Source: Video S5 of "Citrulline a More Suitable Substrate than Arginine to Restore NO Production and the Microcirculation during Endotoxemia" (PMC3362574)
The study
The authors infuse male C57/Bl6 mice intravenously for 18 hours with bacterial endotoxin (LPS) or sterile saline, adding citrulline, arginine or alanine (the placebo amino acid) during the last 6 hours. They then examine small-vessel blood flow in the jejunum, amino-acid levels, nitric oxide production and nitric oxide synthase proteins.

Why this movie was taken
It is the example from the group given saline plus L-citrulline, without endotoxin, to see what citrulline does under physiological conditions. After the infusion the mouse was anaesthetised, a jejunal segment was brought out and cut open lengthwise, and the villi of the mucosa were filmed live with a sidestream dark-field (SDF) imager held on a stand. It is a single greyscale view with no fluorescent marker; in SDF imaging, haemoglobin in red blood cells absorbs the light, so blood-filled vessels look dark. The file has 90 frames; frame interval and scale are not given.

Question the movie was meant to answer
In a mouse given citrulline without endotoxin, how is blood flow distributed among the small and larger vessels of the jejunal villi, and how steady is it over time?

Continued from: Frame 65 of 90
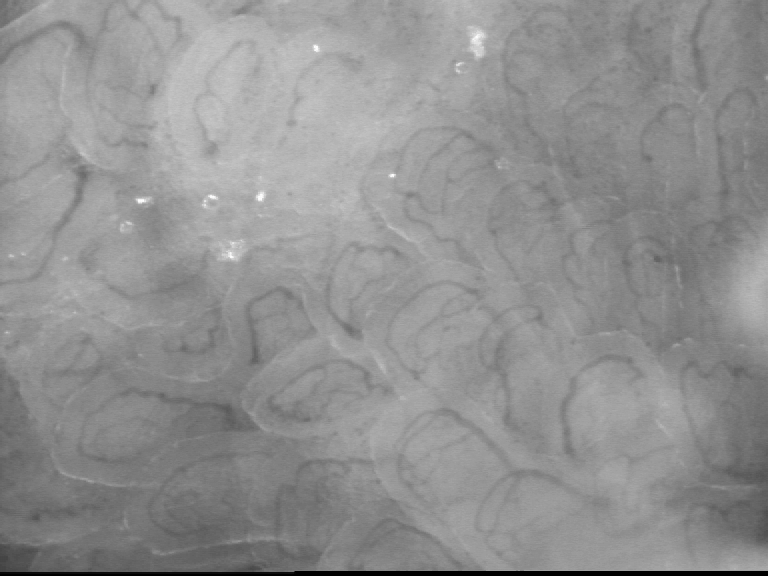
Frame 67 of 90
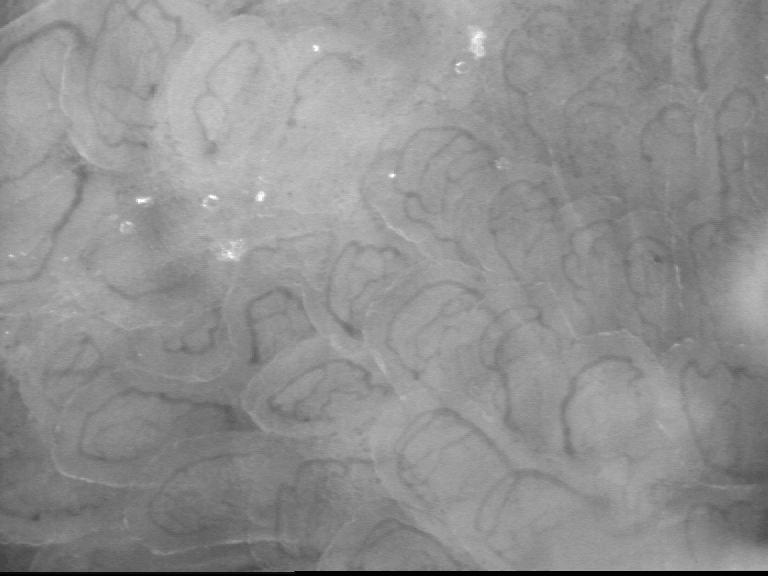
Yet another plasma gap enters the curved vessel beside the debris, while the villi keep their wider blood distribution. Its bend and opposite limb are filled, and its limb toward the shadow is traceable at first but loses its sharp line by the end. Earlier gaps began in just this place and then moved around the bend, so thinning of red cells is the likeliest cause; the shadow that remains is always there and is not blood spreading out of focus.

In the villus with the angular arch, red cells fill the arch and a fine branch crossing inside it, and both keep their course and calibre. The thick trunk across from it and the marginal arcades also stay filled, so arteriolar tone has probably held steady. The small loop in the broad-rimmed villus keeps its ring and stem.

Recurring gaps in one vessel, at irregular intervals and without narrowing, show an open channel whose red-cell supply varies from moment to moment.

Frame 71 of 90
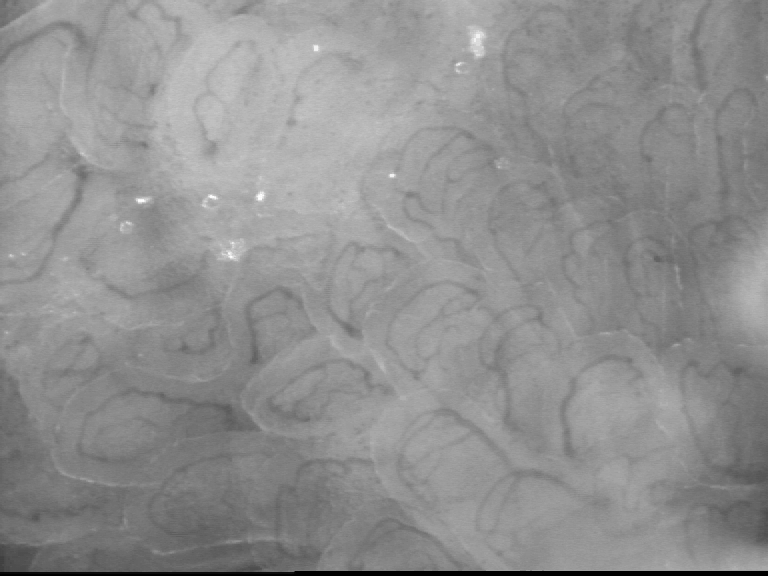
Red cells travel through the curved vessel beside the debris from the shadowed limb, around the bend and into the opposite limb. A plasma gap first lies in the shadowed limb, at frames 67–68; it is at the bend at 68–69 and in the opposite limb at 69–70, with a dark column refilling behind it, and the vessel is continuous by the end. The gap covers roughly ten vessel widths per frame, and it takes the course that every earlier gap here took. Combing appears where the two halves of a frame catch it at successive positions.

At the end another gap enters the villus where two arches converge on a thick trunk: one arch lightens near the tip, and by the last frame the gap has moved along it toward the trunk.

The nearby thick trunk and angular arch stay steady, as expected if each change lies within a single vessel. Marginal arcades elsewhere keep their calibre, so intermittent red-cell traffic here does not require altered arteriolar tone.

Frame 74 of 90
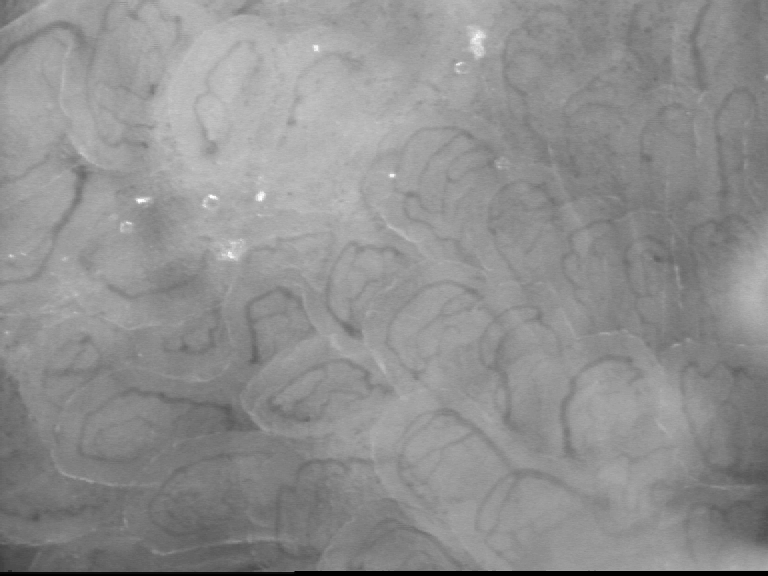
The thick trunk fed by two arches is draining its villus. A plasma gap that entered one arch near the tip moves along it and into the trunk over frames 71–73, heading for the base, and red cells follow behind it. Two vessels joining into one wider vessel, with blood running from the tip toward the base, fit a collecting venule rather than a feeding arteriole.

The curved vessel beside the debris now keeps an unbroken column in every frame, so its gap has passed and cells have followed.

In the villus beside the broad-rimmed one, gaps again pass through several vessels: one short side branch is broken by combing at first and becomes a clean, dark line as red cells fill it, and a further gap starts along the vessels near its upper end. The small loop in the broad-rimmed villus keeps its ring and stem, and the angular arch and marginal arcades hold their calibre. Arteriolar supply therefore probably remains steady.

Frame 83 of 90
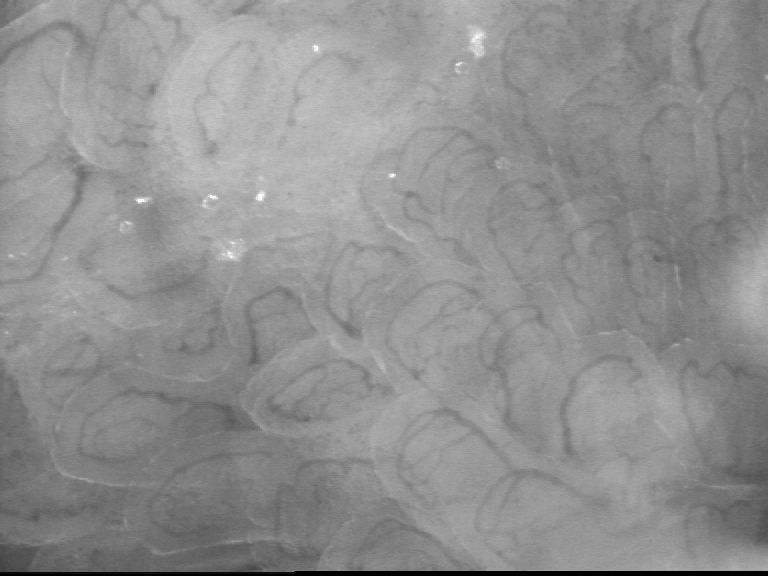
Two plasma gaps pass in succession through the marginal arcade of an elongated villus beyond the angular arch. Each starts in the thinner lower limb, rounds the end of the villus and moves along the upper limb toward its thick, dark trunk; the first runs over frames 75–79 and the second over 79–83. Blood therefore flows from the thinner limb into the trunk, which probably drains this villus. In the villus beside the broad-rimmed one, another gap runs down the flank vessel over frames 74–78, in the same direction as before.

The curved vessel beside the debris keeps an unbroken column in every frame, so gaps come irregularly rather than at fixed intervals.

The trunks and marginal arcades hold their calibre, and no villus empties or newly fills, so arteriolar supply has probably stayed steady. The small loop in the broad-rimmed villus keeps its ring and stem, and the fine branches of the central villus and the arches above it stay filled, without recruitment of closed capillaries.

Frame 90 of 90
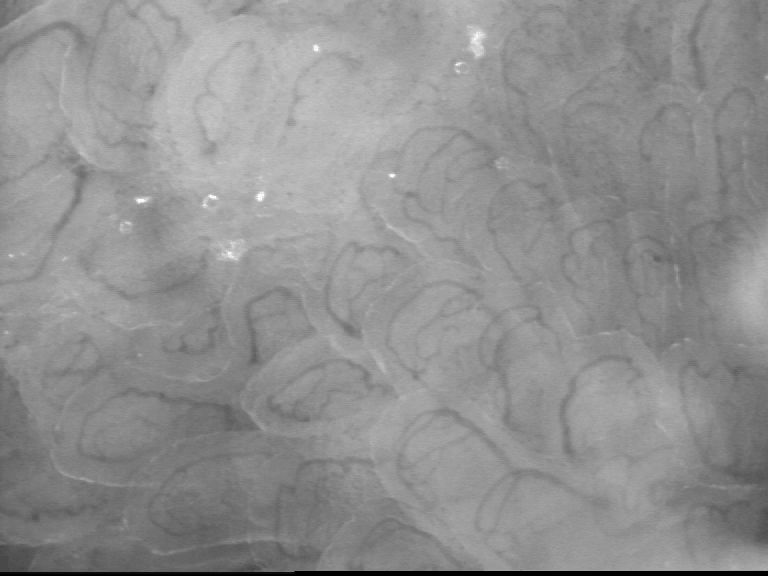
The villi end the movie perfused as they began: the marginal arcades and thick trunks keep their calibre, and no villus has emptied or newly filled. In the curved vessel beside the debris, one more, fainter plasma gap starts in the shadowed limb near frame 88 and has passed the bend by the last frame, the same direction as every earlier pass. In the central villus, the small loop under the tip is filled, as it has been throughout.

Across the clip, arteriolar supply has therefore probably stayed steady. Blood flows through small and larger vessels of many villi; individual small vessels carry it at different speeds, and plasma gaps interrupt red cells locally without stopping flow.

Endothelial nitric oxide could help keep these arterioles open: in other mice without endotoxin, loss of the endothelial synthase lowers the number of perfused vessels per villus [PMC8584871]. This movie measures neither nitric oxide nor arteriolar tone, and whether citrulline changed perfusion needs comparison with the other saline animals.

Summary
Each jejunal villus carries its own blood supply. Vessels in its core fill a net beneath the pale absorptive epithelium, and arteriolar tone, which endothelial nitric oxide can relax, sets how much blood enters. Haemoglobin makes red-cell-filled vessels dark. From frame 1 to 90, marginal arcades and thick trunks kept their course and filling, with widths constant to within several per cent, and no villus emptied or newly filled. Arteriolar supply was therefore probably steady.

Blood was flowing. Plasma gaps between red cells travelled along many vessels while the villi themselves hardly moved. A long gap entered the arch of the broad-rimmed villus around frames 18–20, passed the fork into its small loop by 22 and left through the stem at 28. At least seven clear gaps and one faint one ran through the curved vessel beside the debris (starting near frames 9, 24, 30, 33, 58, 60, 67 and 88), all from the shadowed limb around the bend. Others crossed the central arcade (2–4, 13–15), an inner arch above it (33–38), a heavy arcade (59–61), a trunk fed by two arches (70–73) and an elongated villus (75–83). Elapsed time is unknown.

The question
Largely answered for distribution and steadiness. Blood is distributed widely: many neighbouring villi hold red cells in larger arcades and in finer branches, and moving gaps show flow in fine vessels and in some larger ones. Flow direction did not reverse in any vessel with repeated passes, and gaps crossed the curved vessel at a similar speed each time. Two trunks receive blood from thinner limbs, so they are probably venules.

Red-cell content is less constant in small vessels, which lose their cells for one to several frames and refill. Speeds differ: roughly ten vessel widths per frame in the curved vessel, about two in the small loop. Absolute speed cannot be given without a frame interval and scale, and vessels without gaps are harder to judge. The clip is too short to exclude slow vasomotion. It cannot show what citrulline does; that needs the saline animals given placebo or arginine.

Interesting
1. Plasma gaps passed repeatedly and irregularly through the curved vessel, while nearby vessels kept their calibre. Oxygen delivery to small stretches of epithelium could therefore be intermittent without any arteriolar change. Confidence in the gaps is high; their origin in uneven division of red cells at upstream forks is a guess. Labelled red cells and plasma, filmed faster and further upstream, would test it.

2. Several roughly parallel arches fill one villus just above the central one, whereas other villi show mainly one arcade. While a gap crossed an inner arch (frames 33–38), the outer arch stayed filled, so parallel paths could protect absorption when one branch carries few cells. The event is visible; the function is a guess, and depth or viewing angle may exaggerate the difference between villi. Three-dimensional imaging, then blocking one branch, would test it.

3. Pale epithelial rims differ in apparent width, notably around the broad-rimmed villus. Tilt is the simplest explanation; real differences in thickness or fluid content would change the diffusion distance to capillaries. Confidence in a biological difference is low. Optical sectioning, or histology of the same villi, would decide.

